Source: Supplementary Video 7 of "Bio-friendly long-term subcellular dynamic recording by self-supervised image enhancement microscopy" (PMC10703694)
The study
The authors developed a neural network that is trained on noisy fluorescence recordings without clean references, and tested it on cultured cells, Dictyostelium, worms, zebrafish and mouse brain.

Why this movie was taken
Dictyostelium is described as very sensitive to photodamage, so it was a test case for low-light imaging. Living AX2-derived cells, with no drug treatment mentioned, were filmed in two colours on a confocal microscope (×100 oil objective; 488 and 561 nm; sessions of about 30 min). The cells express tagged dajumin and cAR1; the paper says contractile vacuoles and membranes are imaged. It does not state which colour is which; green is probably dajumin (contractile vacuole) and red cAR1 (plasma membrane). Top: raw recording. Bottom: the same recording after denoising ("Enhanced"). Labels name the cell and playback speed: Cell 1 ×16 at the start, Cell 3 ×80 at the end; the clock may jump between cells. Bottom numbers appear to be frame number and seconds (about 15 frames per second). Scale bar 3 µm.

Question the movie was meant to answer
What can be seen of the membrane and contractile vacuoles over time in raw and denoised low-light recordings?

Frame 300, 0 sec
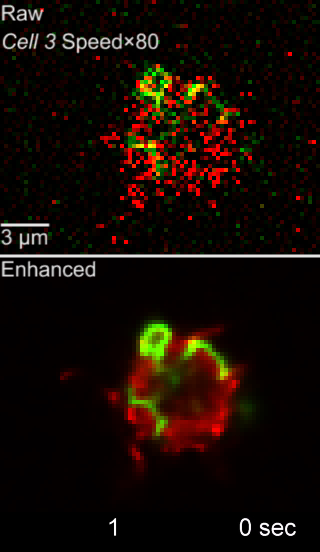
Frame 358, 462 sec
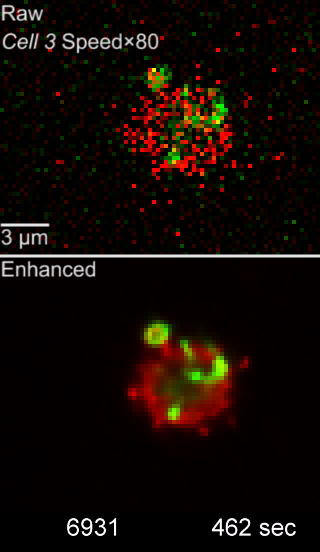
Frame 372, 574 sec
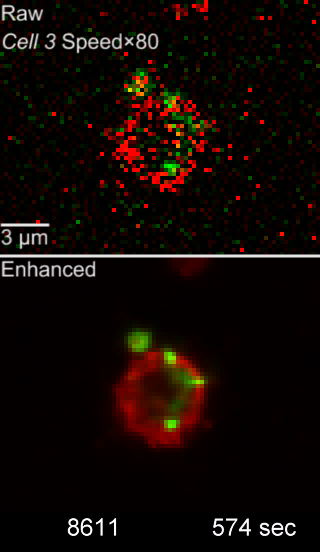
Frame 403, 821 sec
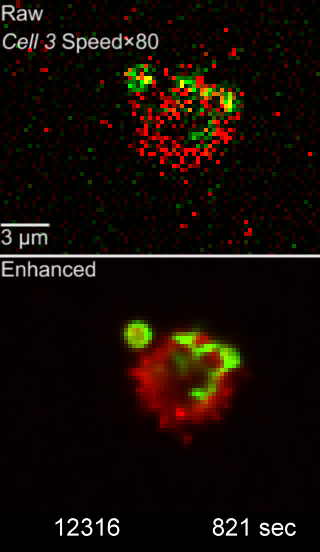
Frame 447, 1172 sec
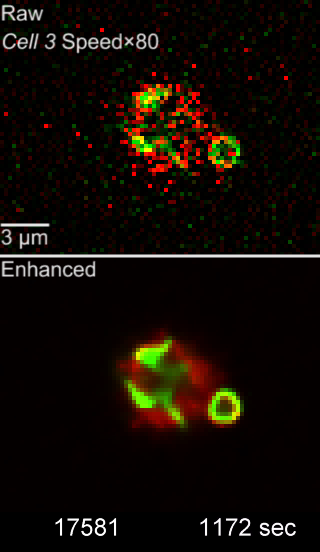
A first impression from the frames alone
A dajumin vesicle with a cAR1-positive rim persists outside the main outline for over 20 minutes. Seen: a ring about 2 µm across bulges at the margin at 0 s, meets the cortical tubule by about 231 s, later lies beyond the cAR1 outline, and is still a clear ring at 1316 s. Its rim carries both markers even in raw data. Known: normal bladders fill and discharge in tens of seconds and vacuole membrane normally stays separate from plasma membrane. Inference: it may be a bleb whose plasma membrane is closely lined by vacuole membrane, a stalled docked bladder, a bladder being extruded whole, or a shed double-membrane vesicle. Extrusion of a contractile vacuole bladder would be an unusual route for losing water or damaged membrane. Crosstalk between the two detection channels could also give an apparent cAR1 rim.

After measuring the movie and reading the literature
A vacuole bead persists at an amoeba's edge
In one amoeba, a bead carrying markers of both the water-collecting vacuole and the outer cell membrane sits at and then beyond the cell edge over a 22-minute recording, although it goes out of focus and comes back smaller, so it may not be the same vacuole throughout.

The tests that would settle this finding cannot be run on this movie: a z-stack to place the bead, a cytosolic or outside dye to identify its lumen, and photobleaching to test its connection. Tests that could be run gave mixed answers.

Dictyostelium contractile vacuole bladders collect water, dock at the surface and collapse. In published parental cells in water each lasted about 101-118 s. Cell 3 was cultured in HL5 and its imaging medium was not found, so that timing is a guide only.

In this one cell, a dajumin-GFP ring lies at the margin at 0 s and a similar ring is clear at 1316 s. It is clear in 92 of 166 frames. It leaves focus around 600-688 s and about 40 s cannot be followed. Its diameter grows to 2.23 µm, and is about 1.5 µm after it returns. One bladder persisting throughout is possible but not shown; discharge or replacement is a live alternative.

The cAR1 rim is better supported. Raw red is above background in 89 of 89 selected ring frames. An intensely green bladder in Cell 2 has background-level red, arguing against bleed-through if display scaling is equal. The rim appears in averages of raw frames, so denoising did not create it.

Early cAR1 forms an arch continuous with the cell outline over a closed dajumin ring, as a bladder pushing out the plasma membrane should look. A tubule also runs into it. Later the bead lies further out and no dajumin link is visible. It turns with the interior in two of three intervals, but not in frames 438-452. A late red neck was not distinguishable from nearby cell signal (33 of 56 frames, p=0.12). The 33 nm red-green radius difference cannot count membranes.

The best reading, at about 50%, is a bladder retained for long stretches in an attached plasma-membrane bulge, perhaps in a stressed cell. A single membrane with both proteins, replacement during the loss of focus, and a shed vesicle that sticks all remain. The cause is untested.

Fig. 6 and the text passages read do not report the bead; the relevant supplementary figures were not supplied. The nearest paper opened describes prolonged bladders in copine A mutants. What is left as new is one cell with a protruding, cAR1-rimmed, bladder-like bead: an unusual case, not evidence for a route of vacuole extrusion.

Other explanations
1. One membrane with both markers, through overexpressed cAR1 in the bladder or fusion with plasma membrane: about 20%. For: bright-green tubules in Cell 3 also carry red 115-136, though they lie at the red cortex; 33 nm is not resolvable. Against: early red is an open arch while green is closed.
2. Discharge and refilling, or a different bladder after the loss of focus: about 15%. For: the size change and about 40 s untracked, 8 s sampling. Against: the faint spot stays in place for part of the interval.
3. Shed double-membrane vesicle sticking to the cell: about 8%. For: no distinct neck, no green link late, one interval without co-rotation. Against: co-rotation in the other two intervals, which adhesion could also give.
4. Ordinary bladder cut obliquely inside a normal outline: about 5%. Against: the bead projects beyond the cell from several angles; no z-stack.
5. Bleed-through or denoiser artefact: about 2%. Against: Cell 2 control and raw averages.

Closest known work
Nearest opened: PMC7262877. Copine A mutants have larger vacuoles persisting 2-3 times longer than the 101-118 s of parental cells in water, some incompletely emptied. Same: prolonged dajumin-marked bladders. Different: mutants, water, no plasma-membrane marker or protruding bead in the passages read. Left as new: one cell without a stated mutation in which a bladder-like bead projects with cAR1 around it.
PMC9344532 (opened): review of docking, kiss-and-run discharge and discharge mutants (LvsA, Disgorgin, SecA).
PMC2653498 (opened): AmtA is mutually exclusive with dajumin, AmtB reaches the contractile vacuole, so marker sharing is protein-specific.
PMC5012570 (opened): vacuoles reach 2-4 µm and discharge by giant kiss-and-run.
PMC3315810 (Essid et al.): not available.
PMC11906356 (abstract only): blebbisomes, large organelle-rich vesicles shed by other cells.

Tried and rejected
Bleed-through, with the Cell 2 control; denoiser artefact, with raw averages. Withdrawn from my earlier draft: the ring keeps a similar size (it does not), a narrow neck (no significant excess), and constant co-rotation (fails in 438-452). Radius difference as proof of two membranes. Comparison: Cell 1 bladders have red 50-108 on bright green, below that cell's membrane at 102-193; the late ring's red, 143-147, is at or above the Cell 3 margin at 125-141, but the early ring is below it, 112 against 145. Loss of cell area (708 to about 480 px) was not separated from focus and bleaching.

